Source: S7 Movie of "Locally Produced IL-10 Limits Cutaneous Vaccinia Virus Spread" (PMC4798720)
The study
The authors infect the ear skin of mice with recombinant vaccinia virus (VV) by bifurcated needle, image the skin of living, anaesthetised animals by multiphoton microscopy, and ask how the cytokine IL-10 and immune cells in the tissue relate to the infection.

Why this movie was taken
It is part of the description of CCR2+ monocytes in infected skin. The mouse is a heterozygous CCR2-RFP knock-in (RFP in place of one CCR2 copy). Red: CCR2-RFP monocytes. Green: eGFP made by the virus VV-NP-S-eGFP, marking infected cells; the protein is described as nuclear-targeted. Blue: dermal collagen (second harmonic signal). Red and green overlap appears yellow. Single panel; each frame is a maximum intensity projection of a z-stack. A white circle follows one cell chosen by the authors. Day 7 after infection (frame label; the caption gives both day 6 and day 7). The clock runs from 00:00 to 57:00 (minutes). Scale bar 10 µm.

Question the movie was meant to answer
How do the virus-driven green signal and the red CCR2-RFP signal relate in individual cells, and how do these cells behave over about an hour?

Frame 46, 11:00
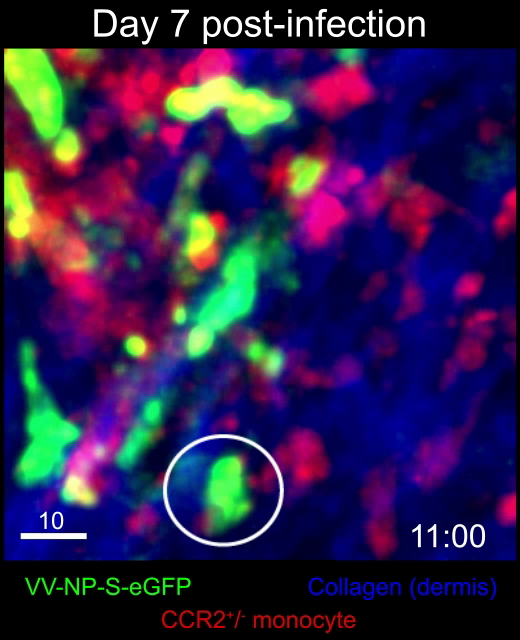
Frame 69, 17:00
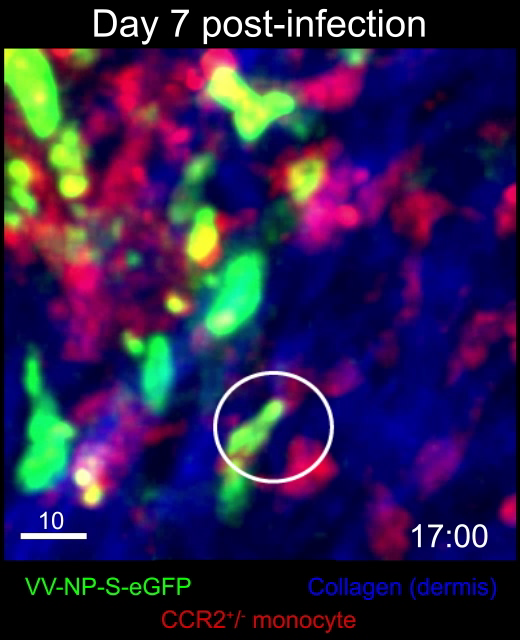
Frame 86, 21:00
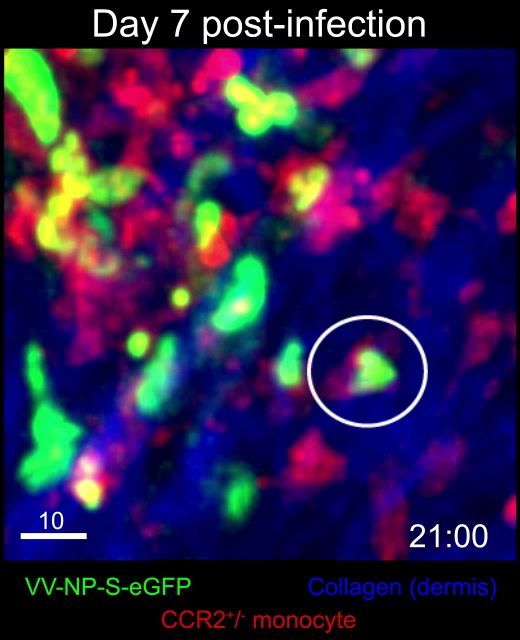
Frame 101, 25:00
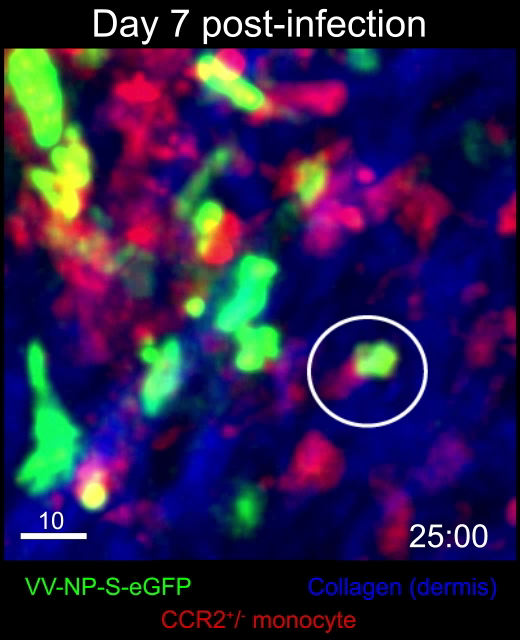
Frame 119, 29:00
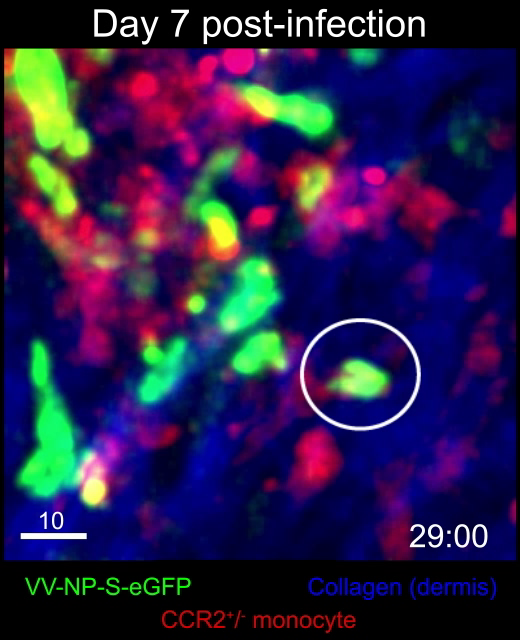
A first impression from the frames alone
An anchored infected cell becomes diffuse and fades after a double-positive leukocyte crawls over it. Frames: the eGFP-only cell is compact and steady until a body carrying RFP and eGFP reaches it about 07:00. After the visitor leaves about 18:00, the cell spreads into a weaker patch at 18:00-19:00 with dim eGFP haze beside it. It then shrinks and is undetected by about 29:00. The process-bearing and large infected cells stay bright over the same period, so general eGFP bleaching is unlikely. Inference: leukocyte-induced killing, removal of material, or virus-driven lysis that happened to follow the visit. The visitor already carried eGFP on arrival, and a depth change would look similar.

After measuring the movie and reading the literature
An infected cell dims; contact not shown causal
In infected mouse skin, one virus-marked cell that a moving immune cell crawled across later dimmed, but it had begun shrinking before the visit and partly re-brightened before vanishing, so this single event does not show that the visit was the cause.

This rests on one cell in one movie. The tests that would decide its fate, the z-stack, a death dye and a fade rate for unvisited cells, cannot be run on a projection, so the cause is untested.

What is seen. At 00:00 the circle holds a bright eGFP cell without RFP above bleed-through. RFP enters beneath it at 07:00-08:00. The visitor, already eGFP+, overlaps it for about ten minutes and leaves near 18:00; a green-only body stays. The circle then follows the visitor, so the authors' 'one virus-infected monocyte' is a hand-off between two bodies. Fig 7E begins at 10:00, during overlap.

The remaining body dims. Its area above a mid threshold falls from 1342 px at frame 75 to zero at frame 114, steepest over about 30 s near 27:00. The process-bearing cell, RFP+ neighbours and collagen do not dim with it, so bleaching and whole-field focus shift are unlikely.

Why contact is not shown as the cause. First, bright area fell from about 1,550-1,620 to 897 px before RFP arrived, while the one fitted comparison cell stayed flat; a partial rebound followed, and eGFP haze was already beneath it. Second, a patch persists at 29:00 and re-brightens from 16 to about 60 at frames 125-129, with red at 4-5, then reaches zero by about 41 min. Third, only 1 of 3 eGFP-only bodies seen touched by double-positive bodies vanished; contacts were judged by eye.

What goes against my own reading. A 150-µm stack makes simple exit from view unlikely. Nothing around the cell moves in depth with it. Recovery is partial, about 40%, so real loss is compatible. The left oval cell dips from 753 to 484 px around its contact before recovering. The visitor's green-to-red ratio shows no sustained rise, but clipping makes that weak.

I infer own movement or reshaping of the cell at about 45%, unrelated decline 30%, visitor-caused damage 15-20%.

S4-S6 lack CCR2-RFP and cannot test repetition. The passages, Fig 7, S4 Fig and supplement describe motile infected monocytes, not a contacted cell fading. The nearest opened paper, PMC7793284, treats disruption of infected cells after T cell contacts in lymph nodes, where one contact typically does not suffice. What remains new is small: one unexplained fading cell and the hand-off inside the circle.

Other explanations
A. Genuine end-stage decline unrelated to the visitor (virus-driven death, or unlabelled cells such as T cells). For: loss began before contact, irregular outlines, only partial recovery, final disappearance. Against: re-brightening at about 31 min; no death marker. 30%.

B. Visitor-induced killing or removal. For: order of events, about 10 min of overlap, smaller remnant afterwards. Against: decline precedes RFP arrival; n=1; 2 of 2 other eGFP-only bodies seen touched stay visible. Their numbers are mixed: the large cell goes 2528 to 3234 px (frames 1 to 121), but touching bodies may be inside its mask; the left oval cell dips 753 to 484 px (frame 51) during and after its contact, then recovers to 730 (frame 101). That dip is compatible with either a temporary contact effect or masking. Visitor green/red is 2.0-2.8 at frames 30-40 and 1.3-1.8 at 60-101, then 1.9-2.2 at 106-111 and 1.5-1.8 later: no sustained rise, but the test is weak because green clips and masks overlap. Another RFP+ cell has a process beside the target from frame 1, so 'first contact at 07:00' is not clean. 15-20%.

C. Bleaching, whole-field focus or display change. Against: process-bearing cell, RFP+ neighbours and collagen hold through frames 106-125. Green falls field-wide late (process-bearing cell 2740 to 1607 px by frame 231), after this event. Under 5%.

D. The body after 18:00, or the patch at 31 min, is a different cell: tracking is lost in the overlap. About 5%; it would weaken both the reader's story and my recovery argument.

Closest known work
Nearest opened: PMC7793284 (passages). It models 2-photon data in which morphological disruption of virus-infected cells (MCMV, MVA-mCherry) was scored after cytotoxic T cell contacts in lymph nodes; one contact typically did not suffice. Same kind of event, an infected cell lost after leukocyte contact. Different: killer cell type, organ, many tracked contacts.
PMC4798720 (source, passages and figures): same sequence read as one motile infected monocyte; no fading target described.
PMC3213107 (passages): phagocytes restrain vaccinia in mouse ear and its spread; no single-cell contact imaging in the passages read.
PMC6024644 (review, passages): cites vaccinia imaging with CD8 T cells; no monocyte contact-and-fade case in those passages.
The primary Hickman and Halle papers were not found by search and were not read.
Left as new: one uninterpreted fading cell, plus the two-body hand-off inside the circle, a correction to how this movie reads rather than new biology.

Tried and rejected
Whole-field drift or focus: collagen and RFP neighbours look unchanged through the fall. Blue-channel phase correlation gave sub-pixel steps between most sampled frames, but jumps of 10-18 px against frame 1 are unreliable and were not used. Interpolation: each frame differs from the mean of its neighbours by more than half the two-frame difference (about 5.8 against 3.8), so no smooth interpolation was seen. Summed green as a mass measure: the display clips, so threshold areas were preferred; the sum is level at frames 85-109 and does not show the gradual area loss. Uptake by green/red ratio: no sustained rise, weak. S6 as a replicate: virus BFP at one rim falls 88 to 29, but whole-field magenta also falls 47 to 31 and monocytes are unlabelled. Not run: fade rate of unvisited infected cells, and an automated contact score. Local collagen correlation and late control readings were cut off in a check and are not used.

